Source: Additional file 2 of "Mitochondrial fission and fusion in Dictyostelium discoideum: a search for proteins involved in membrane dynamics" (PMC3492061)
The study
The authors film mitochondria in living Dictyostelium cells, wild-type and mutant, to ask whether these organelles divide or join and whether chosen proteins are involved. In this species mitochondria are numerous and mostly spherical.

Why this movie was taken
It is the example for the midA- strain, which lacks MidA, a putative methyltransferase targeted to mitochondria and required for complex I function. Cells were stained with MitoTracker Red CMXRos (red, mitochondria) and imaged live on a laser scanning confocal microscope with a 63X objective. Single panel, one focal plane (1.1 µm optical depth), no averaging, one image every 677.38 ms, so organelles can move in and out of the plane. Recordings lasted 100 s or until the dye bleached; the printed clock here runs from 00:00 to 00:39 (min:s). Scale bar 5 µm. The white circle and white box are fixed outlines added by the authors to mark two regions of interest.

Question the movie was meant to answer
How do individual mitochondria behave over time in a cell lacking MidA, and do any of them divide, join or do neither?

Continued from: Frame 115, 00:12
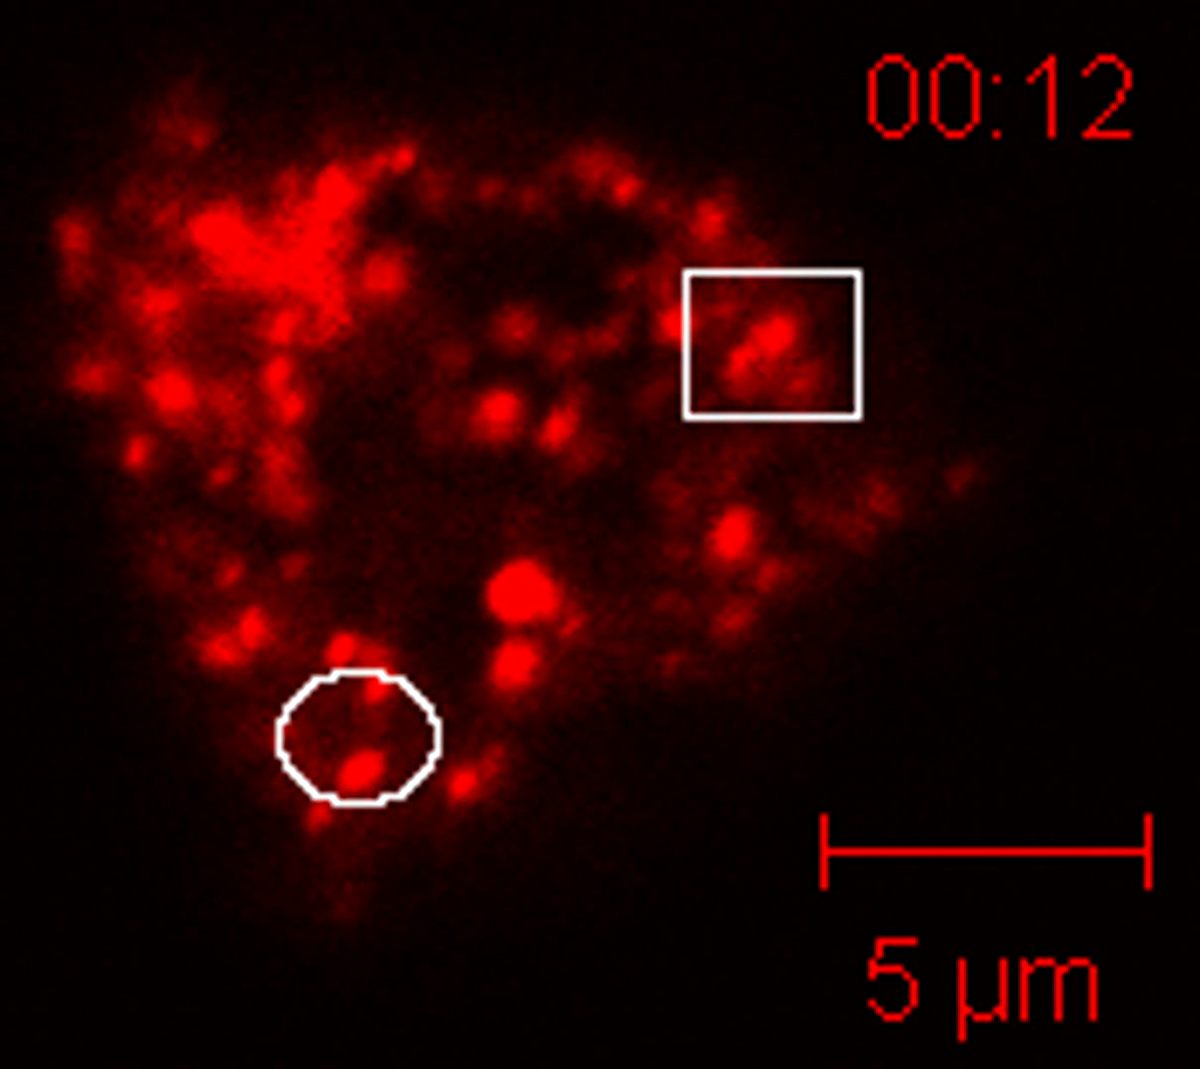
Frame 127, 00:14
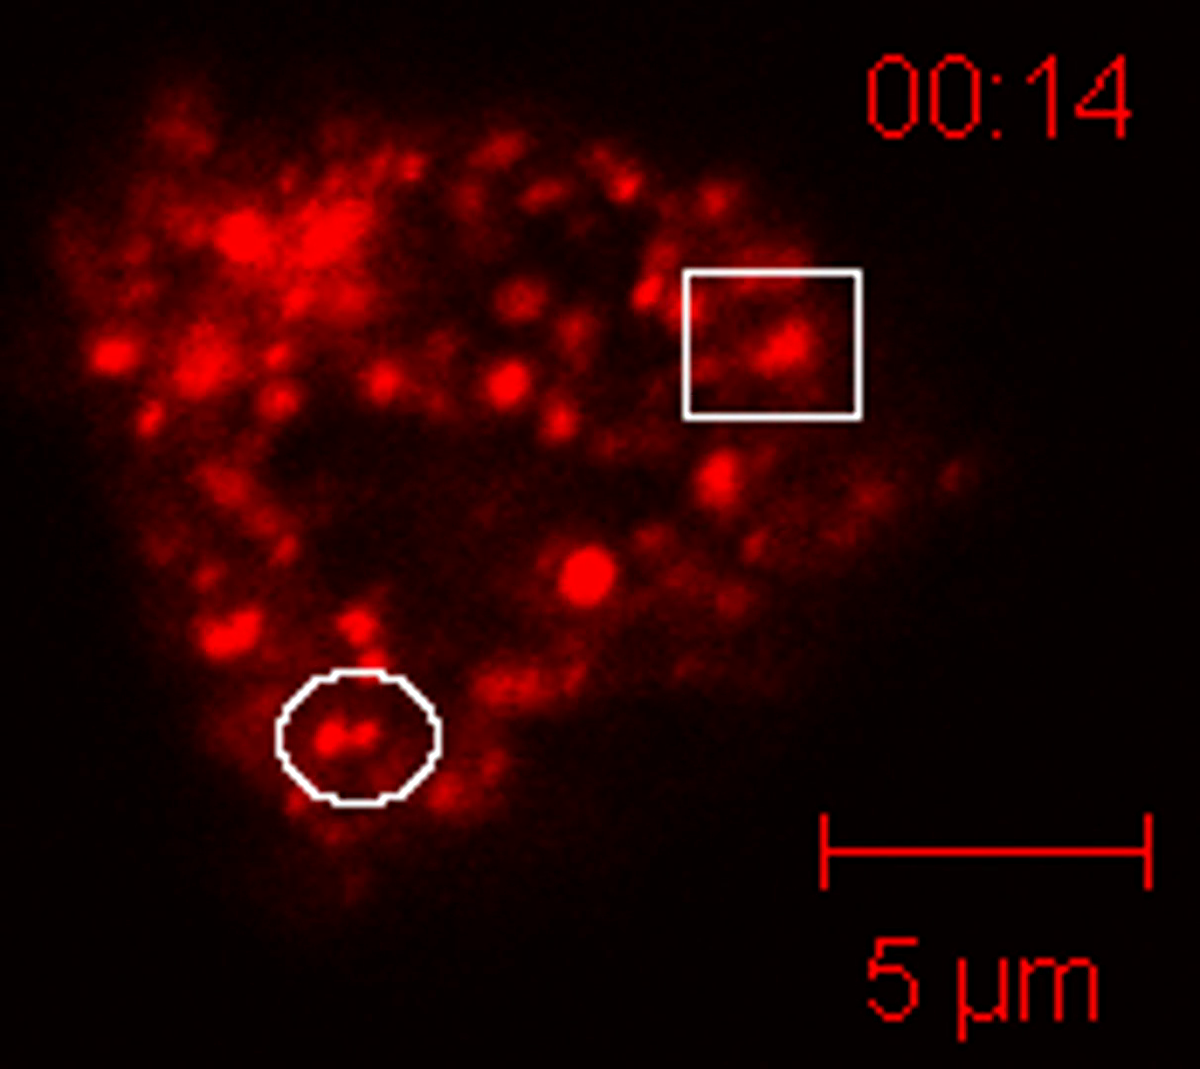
The MidA-deficient cell now shows one of its better division candidates, inside the circle. A single oval mitochondrion takes on two touching lobes, then these become more distinct, about 0.5 µm apart with a faint bridge between them, while both move about 0.5 µm inward together. The ordered change and shared movement fit a constricting organelle, but separation is not complete. Two stacked mitochondria turning side-on, or a newcomer drawing alongside, would look similar.

Below the centre, the large round mitochondrion travels about 1 µm toward the pointed end while its lower neighbour stays behind and spreads into a dim, knobbly row. Their gap roughly doubles, so they were probably only close neighbours. The central pair remains about 1 µm apart and unfused. Near the pointed end, the large mitochondrion outpaces its small neighbour, so the two are not rigidly linked. The blunt-side mass resolves partly into two bodies, again consistent with crowding. The box's lobes look more compact, through overlap or possibly joining.

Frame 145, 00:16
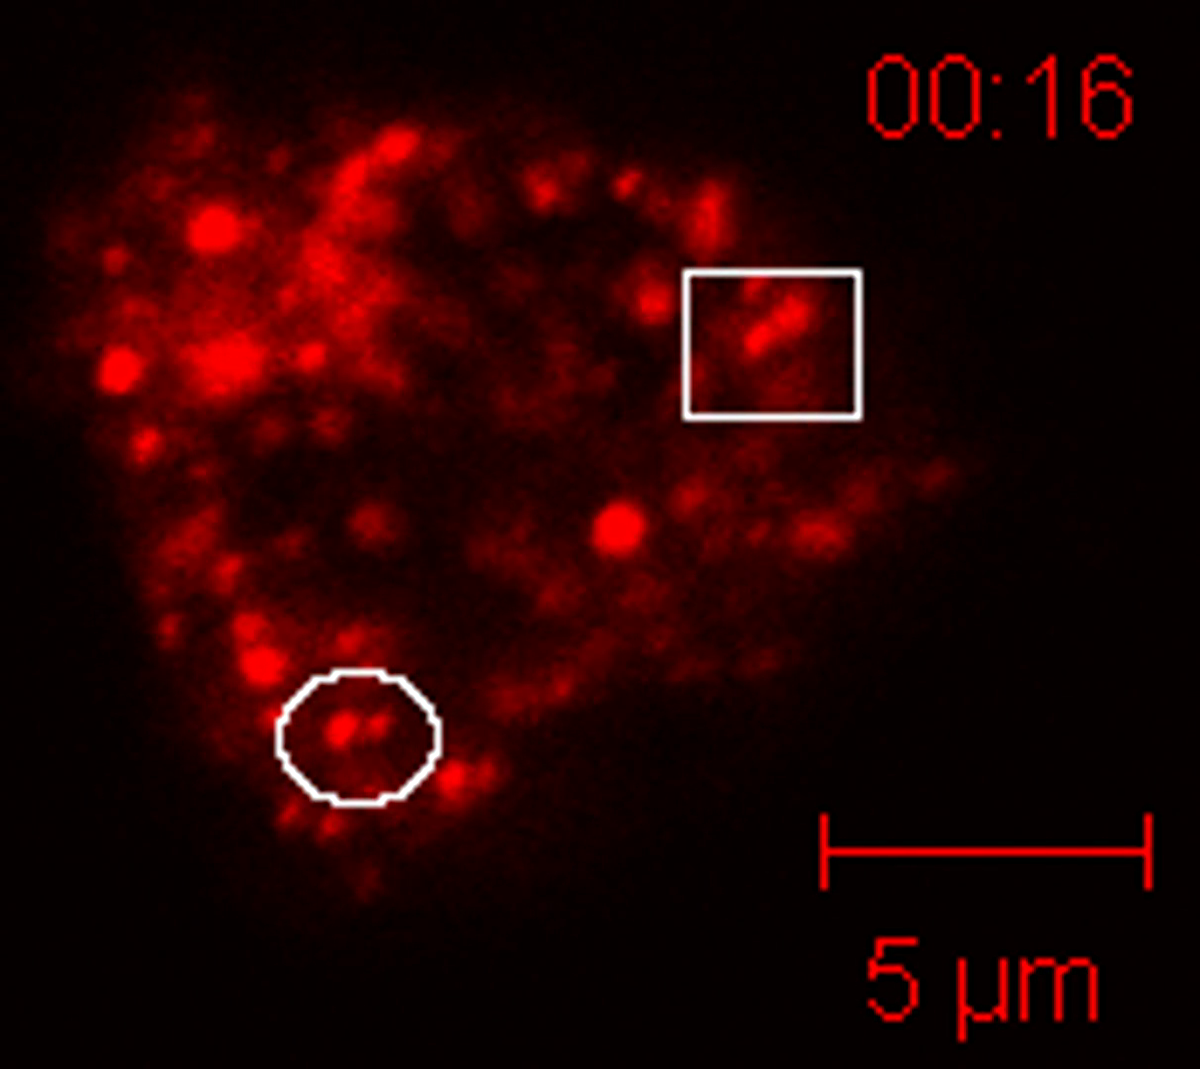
The MidA-deficient cell strengthens its division candidate in the circle: the bridge between the two lobes gives way to a dark gap within one imaging step, and the gap persists. The two bodies stay about 0.5–0.65 µm apart and drift together by roughly 0.2 µm. Completed fission fits, but so do touching mitochondria parting slightly or a neck too thin to resolve; independent travel has not yet been seen.

In the box, the compact body opens into two lobes in a row, about 0.6 µm apart. Their combined signal is close to that of the compact body, so no newcomer is needed: this makes the box the second good division candidate, although a touching pair turning side-on would conserve signal too. It argues against stable joining there.

The large round mitochondrion moves about 1.2 µm toward the pointed end, then reverses by about 0.4 µm. Such reversal suggests opposing motors or changing flow, and its brief shrinkage fits a tilt out of focus. The central pair fades without merging, so its fate is lost. A faint mitochondrion brightens in the previously empty interior, probably entering focus.

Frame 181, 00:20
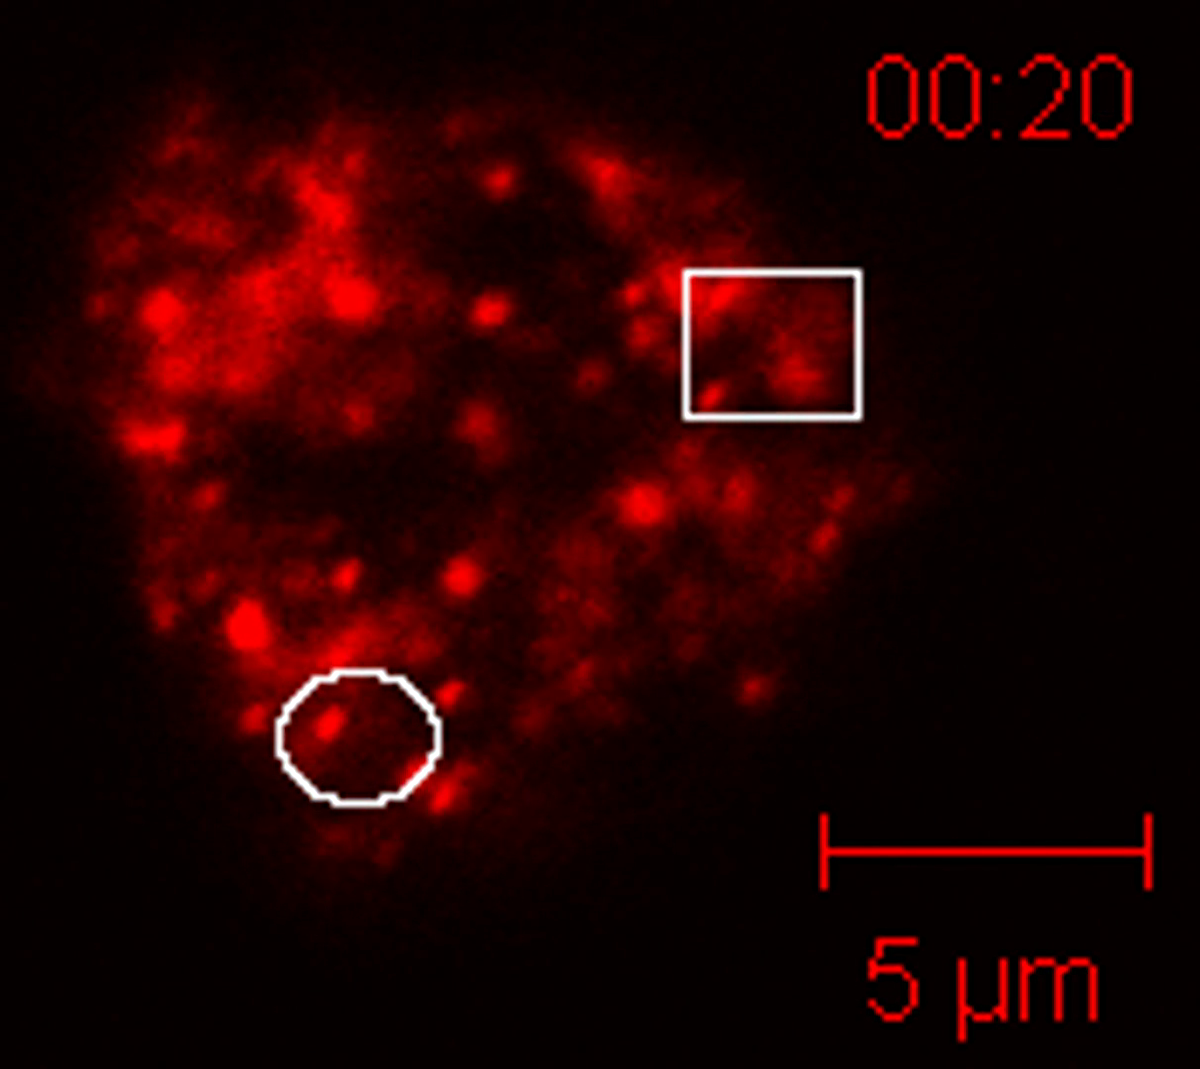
The MidA-deficient cell now turns its division candidate in the circle into a joining candidate. The two bodies, after moving together for about 2 s, close from about 0.5 to 0.45 µm into one lobed rod, and from the next image only a single small oval remains. In this species, two mitochondria that approach, travel together for a couple of images and become one are counted as fused (PMC4801864). The rod still carries the summed signal of the pair, but the single oval carries only about half to two-thirds of it, roughly what the brighter body had alone. The dimmer body therefore more likely tilted or slipped out of focus than merged, although fusion cannot be excluded. Either way, the gap was not proof of fission, as independent travel was never seen.

In the box, the two lobes part from about 0.7 to 1 µm and then disperse into haze, so fission or mere separation of neighbours remains undecided.

Transport is clearer: a mitochondrion beside the circle appears to travel about 1.6 µm into the cell interior over roughly 2 s in successive steps, fastest last, probably driven by motors along a microtubule. The large round one barely moves for about 3 s, then shifts about 0.55 µm and looks smaller, probably partly defocused.

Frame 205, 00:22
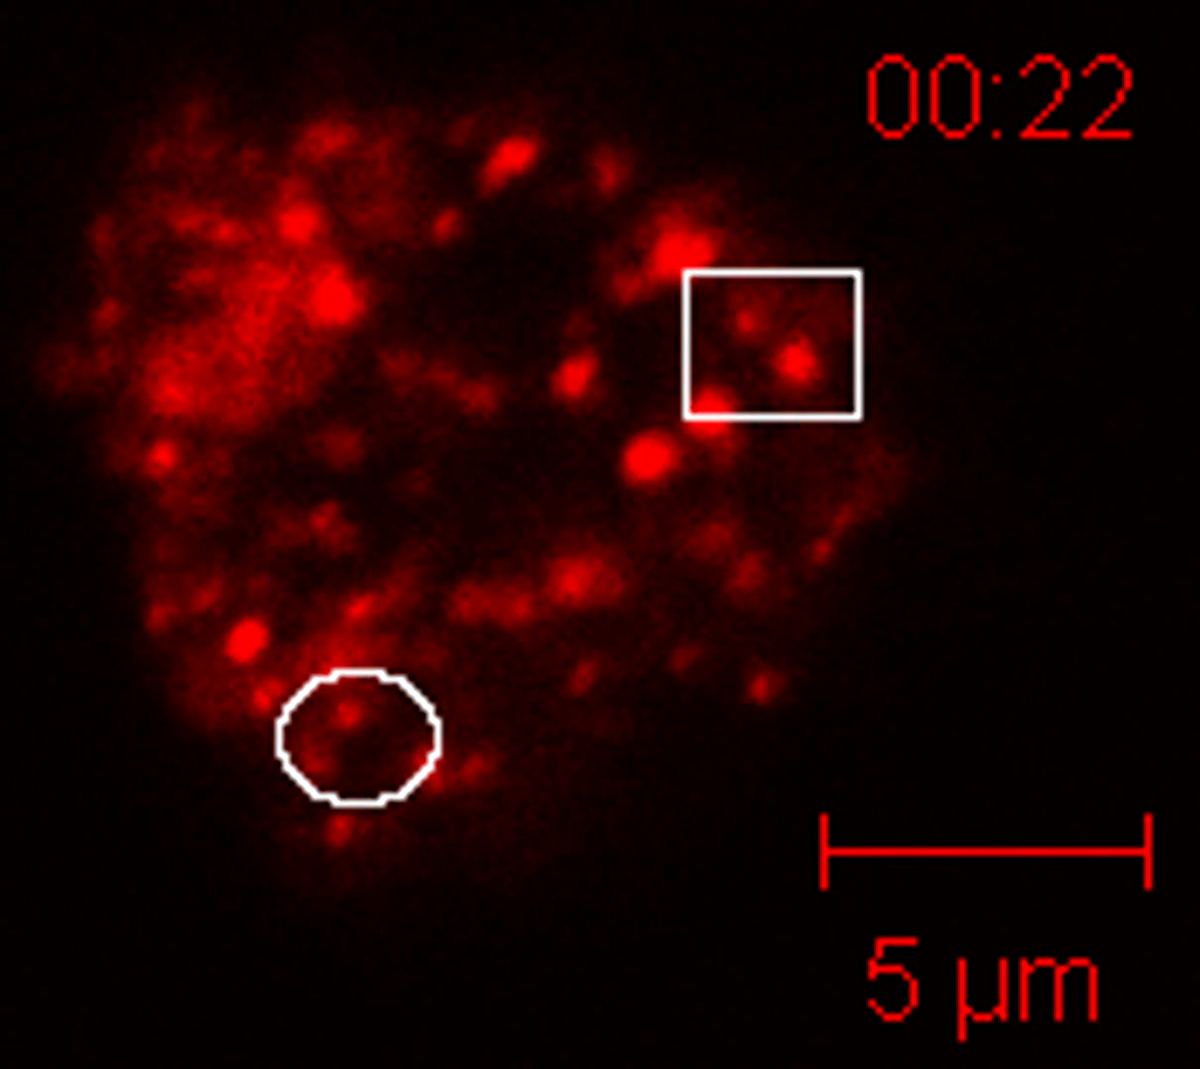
The MidA-deficient cell keeps transporting single mitochondria without visible division or joining. Near the centre, an oval mitochondrion appears to travel about 1.6 µm toward the box over roughly 2.7 s, fastest in the first step. It briefly lines up with a dimmer neighbour, then their separation grows to about 1.6 µm with no shared body in between, so they were passing neighbours. Near the upper edge, a small mitochondrion moves about 1 µm inward while an elongated one that suddenly came into focus stays nearly still. Such unequal motion again favours individual transport, probably by motors, over uniform flow.

In the box, a mitochondrion sharpens out of the haze almost in place, and a fainter one emerges about 1 µm away. The earlier "dispersal" was therefore probably loss of focus, although their identity with the former lobes is uncertain and fission stays undecided. Below the box, another mitochondrion closes to about 1.2 µm from the large round one but stays separate. The circle's mitochondrion dims and shifts about 0.3 µm.

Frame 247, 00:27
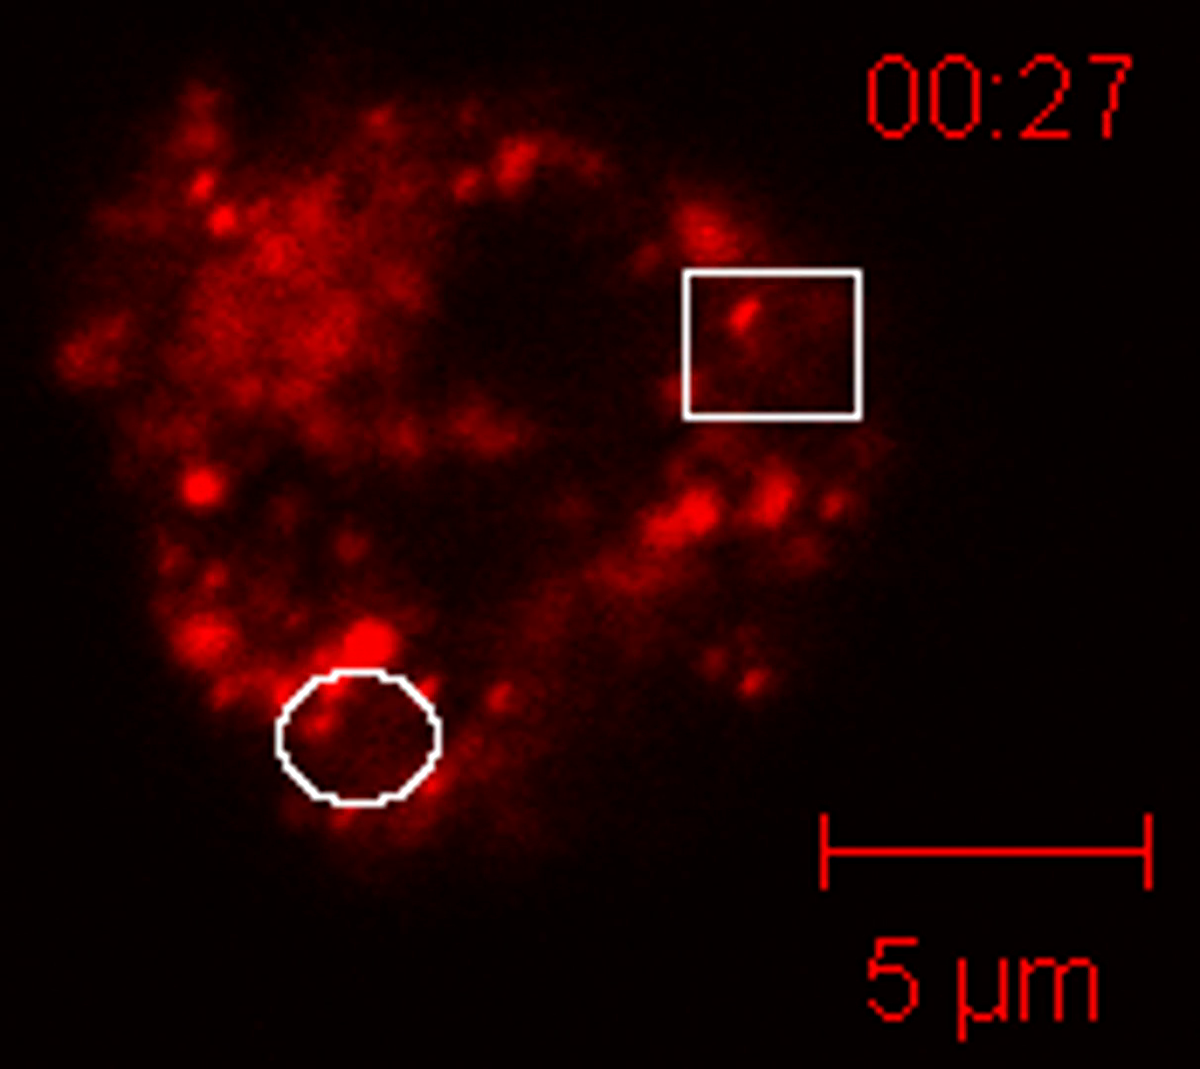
The MidA-deficient cell again brings mitochondria together and parts them without clear division or fusion. Below the centre, a bright round mitochondrion appears against a dimmer body already there, making a two-lobed rod. Within about 1.5 s a gap opens and their centres spread from roughly 0.7 to 1.2 µm. Because the bright member appeared late and stayed compact, a newcomer touching and parting fits better than fission.

Farther below the box, two mitochondria come into focus together and travel about 0.8 µm and 0.4 µm toward the cell edge while closing from about 0.85 to 0.65 µm. They end as a touching, two-lobed pair: shared transport ending in contact, and a possible start of joining. At the upper edge, a small mitochondrion draws up to an oval one. They form a curved, beaded body for about 2 s, then appear as two spots again, which favours contact, although transient fusion cannot be excluded.

In the box, the outer mitochondrion fades almost in place while the inner one stays, so loss of focus explains the drop to one. The large round mitochondrion travels about 0.6 µm away from the box, then dims. As the oval near the centre also fades, the interior empties, probably because mitochondria leave the plane or are displaced by an unstained compartment.

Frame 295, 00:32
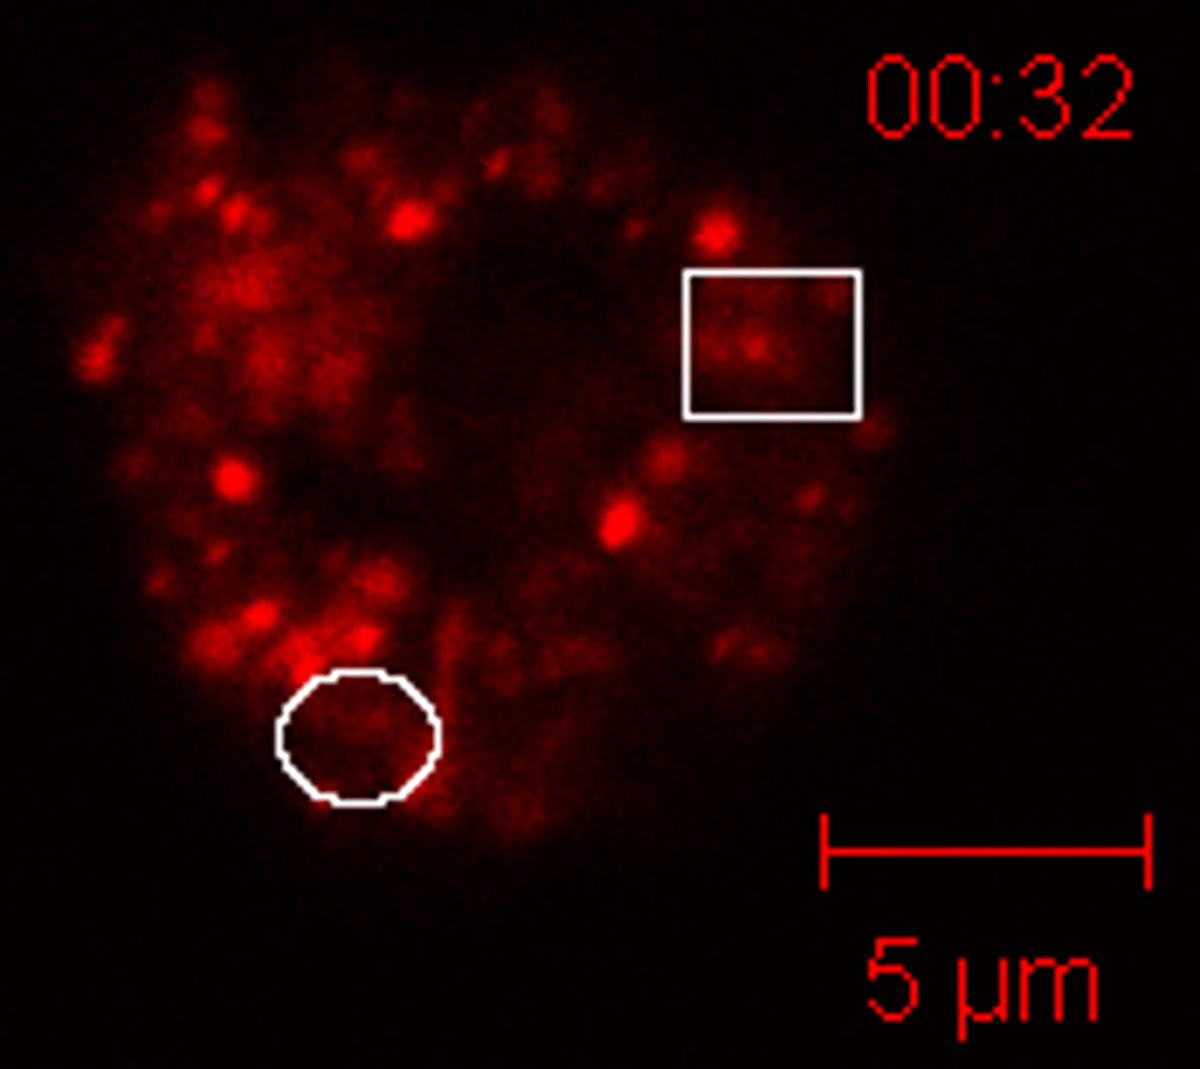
The MidA-deficient cell again parts two mitochondria without proving division. Below the box, a bright and a dim body close to about 0.6 µm in one lobed, elongated outline, then within one imaging step stand about 1.1 µm apart. They draw together again to about 0.75 µm and part to about 1.2 µm while both shift roughly 0.8 µm toward the box. Such repeated approach and retreat, with two bodies already visible beforehand, fits contact better than fission; their summed signal also rises at the first parting, so the brighter one may be a newcomer.

Beside the circle, a thin, straight strand at least 2 µm long and about 0.3 µm wide comes into view at about 00:30 and persists, much dimmer than the round mitochondria. It could be a slender tubular mitochondrion lying in the plane, or a stained membrane fold; only the dye marks it, so its identity stays open.

Elsewhere, mitochondria pass through focus: a tapered one flares on the blunt side for about 1 s, then dims. At the edge beside the box, another fades and reappears almost in place, so disappearance does not mean loss. The round mitochondrion at the blunt side's edge stays within about 0.8 µm, as loose tethering might produce. In the box, one mitochondrion moves about 0.5 µm inward and blurs without dividing. The blunt-side haze dims, probably from bleaching or defocus, so falling membrane potential cannot be inferred.

